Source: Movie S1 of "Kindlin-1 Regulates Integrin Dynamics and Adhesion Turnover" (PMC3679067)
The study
The authors made a keratinocyte line (KS cells, immortalised with SV40) from a patient with Kindler syndrome, a skin-blistering disorder. The patient is homozygous for the KIND1 mutation c.1161delA, and the cells lack kindlin-1, a protein that binds integrin tails, but still express kindlin-2. The authors compare these cells with versions given back full-length or truncated kindlin-1.

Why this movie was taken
It shows the KS cells without any kindlin-1 put back; other movies show the two re-expressing lines. The cells express vinculin, a focal adhesion marker, fused to mCherry. They sit on collagen-1-coated glass and are filmed by TIRF microscopy (penetration depth 90 nm), so only signal close to the glass is seen. There is one panel. Colour is the 'fire' lookup table and codes mCherry intensity, from dark blue (low) through purple and red to yellow (high). One image every 30 s, about 30 min in total. No clock or scale bar is visible in the frames supplied.

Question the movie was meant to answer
How do vinculin-containing adhesions and the cells themselves behave over time when kindlin-1 is absent?

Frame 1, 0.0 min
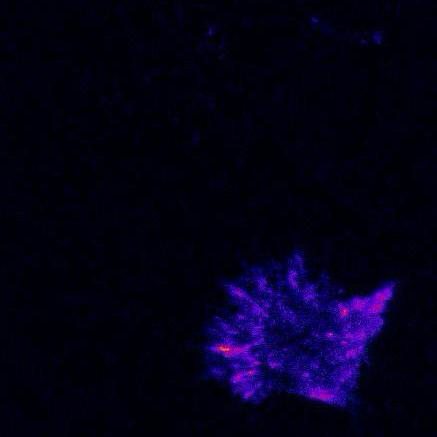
This keratinocyte grips collagen through integrins, probably mainly α2β1, the usual collagen receptor in keratinocytes. Talin and kindlins bind the β-integrin tail and together promote integrin activation and clustering. Talin links the integrin to actin, and when actomyosin stretches talin it exposes sites that recruit vinculin, which strengthens the link. Vinculin-mCherry therefore reports where adhesions have assembled, and in other cells its level tends to rise with load. A migrating cell must build adhesions at the front and release them at the rear. Here kindlin-1 is missing and only kindlin-2 remains, so the movie tests how well the cell can build, hold and turn over adhesions, and whether it can move steadily.

At the start the cell is attached and spread, so the loss of kindlin-1 has not abolished adhesion. Vinculin gathers in elongated, roughly radial streaks along one broad, scalloped margin, as expected where actin bundles pull inward, and one streak is much richer than its neighbours. The opposite side tapers to a vinculin-rich corner, with another patch at a basal corner. The middle holds less, mostly diffuse vinculin, which may be a cytoplasmic pool within the TIRF layer. The broad margin could be a front and the pointed corner a tail, but one frame cannot show direction.

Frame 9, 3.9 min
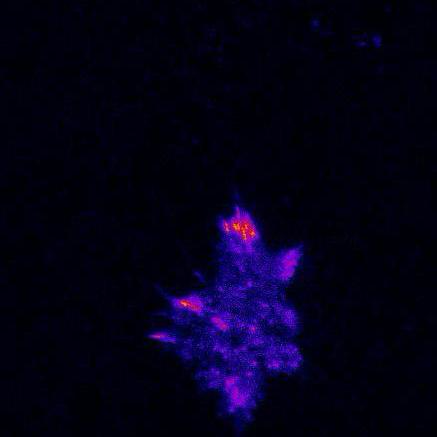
The cell has polarised and begun to move: it releases the pointed corner while the scalloped side creeps forward and then extends more strongly, supporting the earlier guess that these were tail and front. Its footprint shifts by about 0.4 cell diameters in 3.9 min. The corner and the neighbouring basal edge pull in within about 1.5 min, probably because actomyosin tension exceeds their hold on collagen.

From about 1.9 min a narrow protrusion extends from one end of the front, and by 3.4 min its tip is rich in vinculin, suggesting that actin-driven extension is followed by integrin clustering and loading. A closer membrane could add to this TIRF signal. Two more projections grow from the leading margin and gain vinculin by 2.9 and 3.9 min, so the front is split rather than one smooth lamellipodium.

Adhesions stay put as the cell passes. The original rich streak holds its place until about 2.4 min, then fades, while a neighbour that strengthened by 1.5 min now lies behind the advanced edge. Beside the new protrusion, an adhesion present since the start keeps nearly the same position as the margin around it withdraws, so it is left standing out on the trailing flank. Adhesions can therefore form and turn over within minutes without kindlin-1, perhaps supported by kindlin-2.

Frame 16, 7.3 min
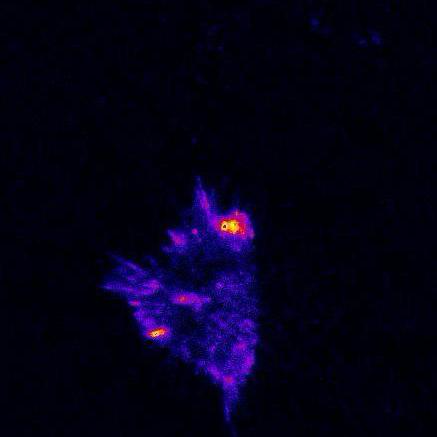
The cell keeps moving the same way, by about another 0.3 cell diameters, and replaces its grips as it goes. On the trailing flank, the adhesion that had stood since the start slides inward and loses its vinculin between 4.4 and 5.3 min, as if its integrin-collagen bonds gave way under tension, and the remains of the old basal corner pull in by 5.8 min. That side becomes a nearly straight edge between the protrusion's tip adhesion and a new tail, probably drawn taut by actomyosin.

Meanwhile, the tip adhesion and one on the leading flank gain vinculin while holding their places, consistent with maturation under load, though closer membrane could contribute. A neighbouring adhesion persists but weakens. From about 4.8 min thin, vinculin-containing projections fan out beyond the leading-flank anchors, and another spike grows beside the tip from about 6.3 min. The new tail forms where the lower end of the first front had gripped; it narrows to a thread that still seems attached. Without kindlin-1, then, some adhesions strengthen for minutes while others fail, and the failures here lie on the trailing side, which lets the cell move on.

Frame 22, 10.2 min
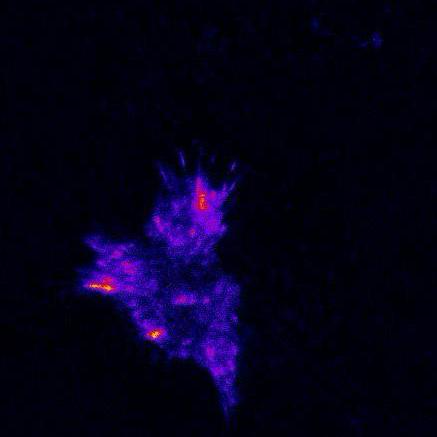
The cell transfers its leading grip from an old adhesion to newer ones while its heading stays nearly the same. The strongest anchor, at the former tip, shrinks from about 8.2 min, slides slightly inward and is gone by 10.2 min, so heavy vinculin recruitment did not make it lasting. Its sliding as the adjoining edge pulls in suggests that the integrin-collagen bonds gave way under actomyosin tension, although local membrane lift could contribute to the loss of signal.

Before that anchor disappears, the neighbouring spike gains a vinculin-rich adhesion that stays in place, and a streak on the leading flank strengthens markedly from 8.7 min. Contact spreads around the spike into a lobe, with fine vinculin streaks beyond it, probably young adhesions along filopodia or beneath thin membrane. The contact area grows by about a sixth, so protrusion outpaces retraction. The straight trailing flank moves inward and becomes notched behind the lobe as its anchor fails, which fits adhesion loss freeing that side to follow.

The older flank adhesion persists and the tail still trails, so the cell remains pulled between separate anchors.

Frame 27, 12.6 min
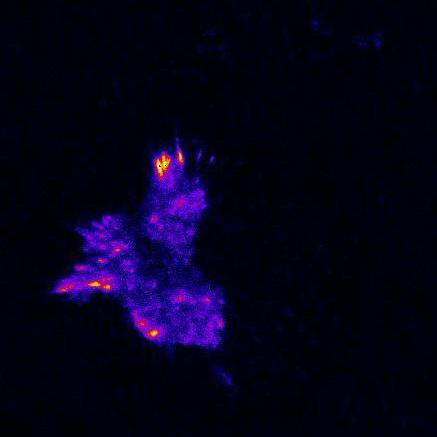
The cell moves its front grip outward again and sheds most of its tail contact. Two of the fine streaks beyond the lobe gain vinculin from about 10.6 min, the outermost on the leading side becoming the strongest anchor. This supports the earlier guess that they were young adhesions, now probably loaded by actomyosin. Meanwhile the spike adhesion fades after 11.1 min and is largely lost by 12.6 min as its edge pulls in. It too was short-lived.

On the leading flank, thin projections extend past the existing rich streak, fill in by 11.6 min and gain a new vinculin-rich tip, while the older streak holds its place. The basal anchor also persists and gains a neighbour.

Tail contact narrows to a thread at about 11.1 min and parts by 11.6 min, and the body's rear rounds up. The isolated remnant stays, then fades by 12.6 min. It could be a torn-off fragment, or a tether arching above the TIRF layer may still join it to the cell. Almost none of the starting footprint is still covered. Without kindlin-1, the cell can still mature adhesions and travel, but its several grips pull it into competing lobes.

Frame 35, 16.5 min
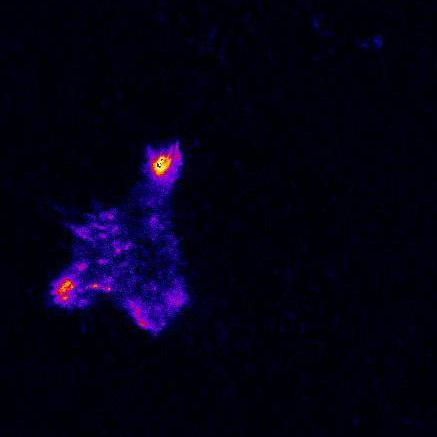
The cell pulls its rear and trailing flank inward without a matching advance at the front, so it contracts between its anchors more than it migrates. Contact area falls by about a quarter, and the footprint shifts at only about half its earlier speed. Most of the retraction happens by about 14.5 min, then slows. The lobe beneath the main anchor narrows to a neck, and the outer fine streaks beside it are lost by 14.0 min, probably before they could mature.

The main anchor stays in place, and its vinculin-rich core becomes more compact. The leading-flank tip broadens into a rich patch, probably by recruiting vinculin under load. Meanwhile, the older flank streak weakens in place, the basal anchors fade, and the spike adhesion beside the main anchor dims after 14.0 min, mostly by 15.0 min. Fainter contact across the body suggests membrane lift or thinning; bleaching could contribute, but cannot alone explain the gain at the flank tip.

Without kindlin-1, the cell can still retract and keep some adhesions for minutes. Its two strong, divergent grips probably oppose each other and hinder steady movement.

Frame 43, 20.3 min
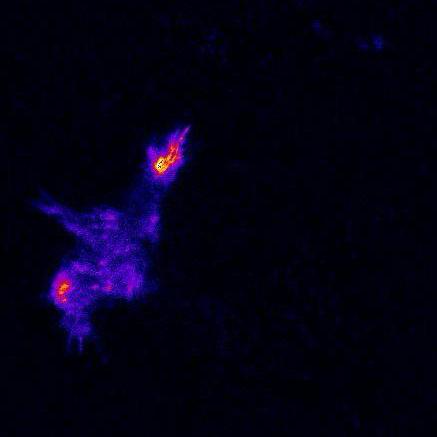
The cell releases its rear while sending out protrusions in three divergent directions, so it reshapes more than it migrates; its footprint still drifts the same way, but at about a third of the first minutes' speed. The rear edge pulls in mostly after 16.9 min; its vinculin streak shortens into a spot that shifts inward and is lost by 19.8 min, suggesting that its integrin-collagen bonds slip or break under actomyosin tension.

The two strong anchors hold their places, although the flank one weakens somewhat. From the main anchor, a vinculin-rich streak grows outward along a lengthening spike, probably because new adhesion assembles as actin extends the membrane. Another flank sends out a thin, vinculin-poor projection. Beside the flank anchor, a faint patch is clear by 17.4 min, apparently separate from the cell. It joins the cell by 18.9 min as a lobe and then bears fine spikes; it is probably a protrusion touching down from above the TIRF layer.

Small adhesions beneath the body give way to more diffuse signal, perhaps through disassembly and closer membrane. Without kindlin-1, protrusion and strong local adhesion continue, but no single front takes over.

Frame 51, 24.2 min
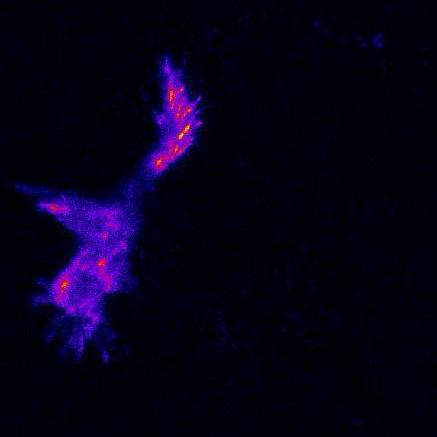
The cell extends its arm stepwise, building new adhesions ahead of the old main anchor, but its body does not follow. The vinculin-rich streak along the spike resolves into discrete streaks by 21.8 min, and one holds its place through 24.2 min. Membrane spreads beyond them, then turns after 22.7 min into a longer lobe with fresh vinculin streaks and fine spikes. This order suggests that actin-driven protrusion comes first and integrin clustering and loading follow.

The main anchor stays put and remains rich for more than a minute after the nearest new streaks are strong, then dims sharply from about 23.2 min to roughly half by 24.2 min, perhaps because newer adhesions take over its load; nearby gains argue against bleaching alone.

The vinculin-poor flank projection matures too: it gains a rich adhesion from about 22.3 min, then extends a thin tip beyond it. The opposite lobe fans out spikes while its anchor weakens but persists. The shoulder below the neck pulls in by 21.8 min, and the rear edge follows.

Without kindlin-1, protrusion and adhesion renewal are vigorous, yet three extensions still compete.

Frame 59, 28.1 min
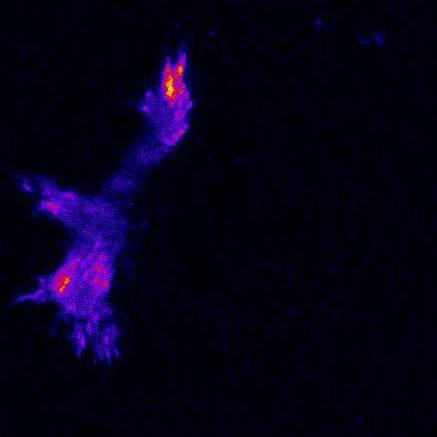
The cell again hands its grip outward along the arm, but the body stays behind, so the arm is stretched rather than followed. A streak near the arm's tip strengthens roughly in place and is the richest adhesion from about 24.7 min, probably as integrins cluster and actomyosin loads it. The old main anchor at the neck fades over the same period and is lost by 27.6 min. The streaks between them also weaken, leaving a long neck with only faint, diffuse vinculin. This supports the load-transfer idea, though the order alone cannot prove it.

The arm's tip advances a little until about 25.6 min, then stops. From about 27 min a small side lobe begins to bulge from the arm beside the strongest adhesion. The cell's other grips persist: the opposite anchor holds fairly steady as a spike lengthens beside it, and the basal spikes partly fill into a small lobe. The flank projection keeps its adhesion and gains a small, brief patch near its thin tip. Body adhesions disperse and the rear edge pulls inward, perhaps with some membrane lift.

Without kindlin-1, adhesions still mature and turn over, but the cell remains pulled among three extensions.

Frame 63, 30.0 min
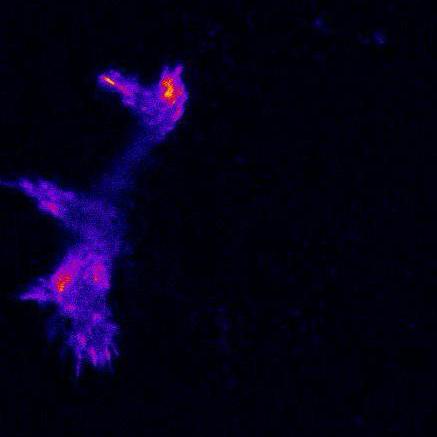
The cell splits its arm's tip into a fork, so even its best-gripped extension takes on a second direction. From 28.5 min the small side lobe lengthens away from the strongest adhesion and sends out a thin spike by 29.5 min. At 30.0 min a very vinculin-rich streak lies along the spike's end, probably as integrins cluster on its actin bundle and tension recruits vinculin. It appears only in the last image, and so abrupt a gain could also include membrane settling onto the collagen.

The older tip adhesion stays roughly in place, while the prongs beyond it shorten and lose vinculin, mostly after 28.5 min. The trailing edge of the tip pulls in and the neck narrows and dims, suggesting continued tension. The flank projection keeps its adhesion and extends a thread, the opposite anchor persists as its spike shortens, and the basal lobe gains small adhesions.

Over 30 min, this kindlin-1-deficient cell has readily built and lost adhesions. It first moved more than one cell diameter on a nearly straight course, then slowed and stretched among several fronts, none of which took over. Whether kindlin-1 loss causes this requires the re-expressing cells.

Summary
This keratinocyte moves by extending membrane with actin, gripping collagen through integrins, and pulling with actomyosin. Vinculin-mCherry marks the resulting adhesions. At 0 min the cell is spread, with radial adhesions along a scalloped edge. By 3.9 min it has released a pointed corner and advanced on the other side. It keeps nearly the same heading while grips are replaced: its richest anchor at 7.3 min slides inward and is lost by 10.2 min, and the tail contact parts by about 11.6 min. By 12.6 min it has moved about one cell diameter and left almost all of its starting footprint.

From about 10.6 to 12.6 min two new, widely separated anchors form and strengthen. The body contracts between them by 16.5 min, with contact area down by about a quarter, and the cell slows. Protrusion then continues in several directions. The arm extends past its anchor, with new adhesions ahead of it by 24.2 min; the old anchor is gone by 27.6 min. By 30.0 min the arm has forked. Late in the movie the cell mainly stretches and reshapes.

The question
The movie answers partly. Without kindlin-1, this cell still forms vinculin-rich adhesions that stay in place, strengthen and turn over, some within minutes and some lasting more than 15 min. The cell moves about 1.5 diameters in all, mostly in the first half and nearly straight, although its protrusions keep changing place. Frames at 0.0, 7.3 and 16.5 min show displacement and replacement of anchors; those at 24.2 and 30.0 min show competing extensions and a narrow, vinculin-poor neck.

In the companion movies, a cell given full-length kindlin-1 stays broad, shifts only about 0.4 of its diameter and still covers about half of its starting footprint at 30 min, whereas the cell with truncated kindlin-1 moves about one diameter and leaves almost all of its own. So full-length kindlin-1 may help keep a broad, stable hold, but this is one cell per line, and the full-length cell also grows several pointed extensions by the end. Other Kindler keratinocytes, in an electric field, made short-lived, filopodia-like protrusions in random directions, and wild-type kindlin-1 restored a single polarised lamellipodium [PMC5756539]. Kindlin-2 may support the remaining adhesions here, but it was not imaged.

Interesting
1. Vinculin richness does not predict adhesion lifetime here. Two tip anchors both reach the top of the display range, yet the first lasts about 7 min (about 3 to 10 min) and the second about 15 min (from about 11 min); the flank anchor, which looks less rich, persists from about 13 min to the end. Load per integrin may matter more than vinculin amount. I am confident of the contrast in these few adhesions, but unsure of its cause. Traction force microscopy with a talin or vinculin tension sensor would test it.

2. The old neck anchor fades from about 23 min, after adhesions just ahead of it became rich at about 22 min and as one nearer the tip strengthens; it is lost by 27.6 min. Load may transfer outward, helping the old adhesion disassemble, or disassembly may be independent. I am moderately sure of the link. Laser-cutting actin bundles at the new adhesions while measuring traction at the old one would test it.

3. Vinculin often concentrates along spikes as, or soon after, they extend (10.2 to 11.6 min, and 29.5 to 30.0 min). Filopodia may seed adhesions, perhaps using kindlin-2. In fibroblasts, filopodial adhesions matured only where the nearby lamellipodium cycled between protrusion and retraction, and vinculin was recruited to them [PMC4167701]; here, most of the fine streaks not reached by the cell edge were lost, which fits. The sequence is fairly clear, the mechanism a guess. Imaging actin, kindlin-2 and a membrane marker together, then depleting kindlin-2, would test it and separate recruitment from membrane settling.

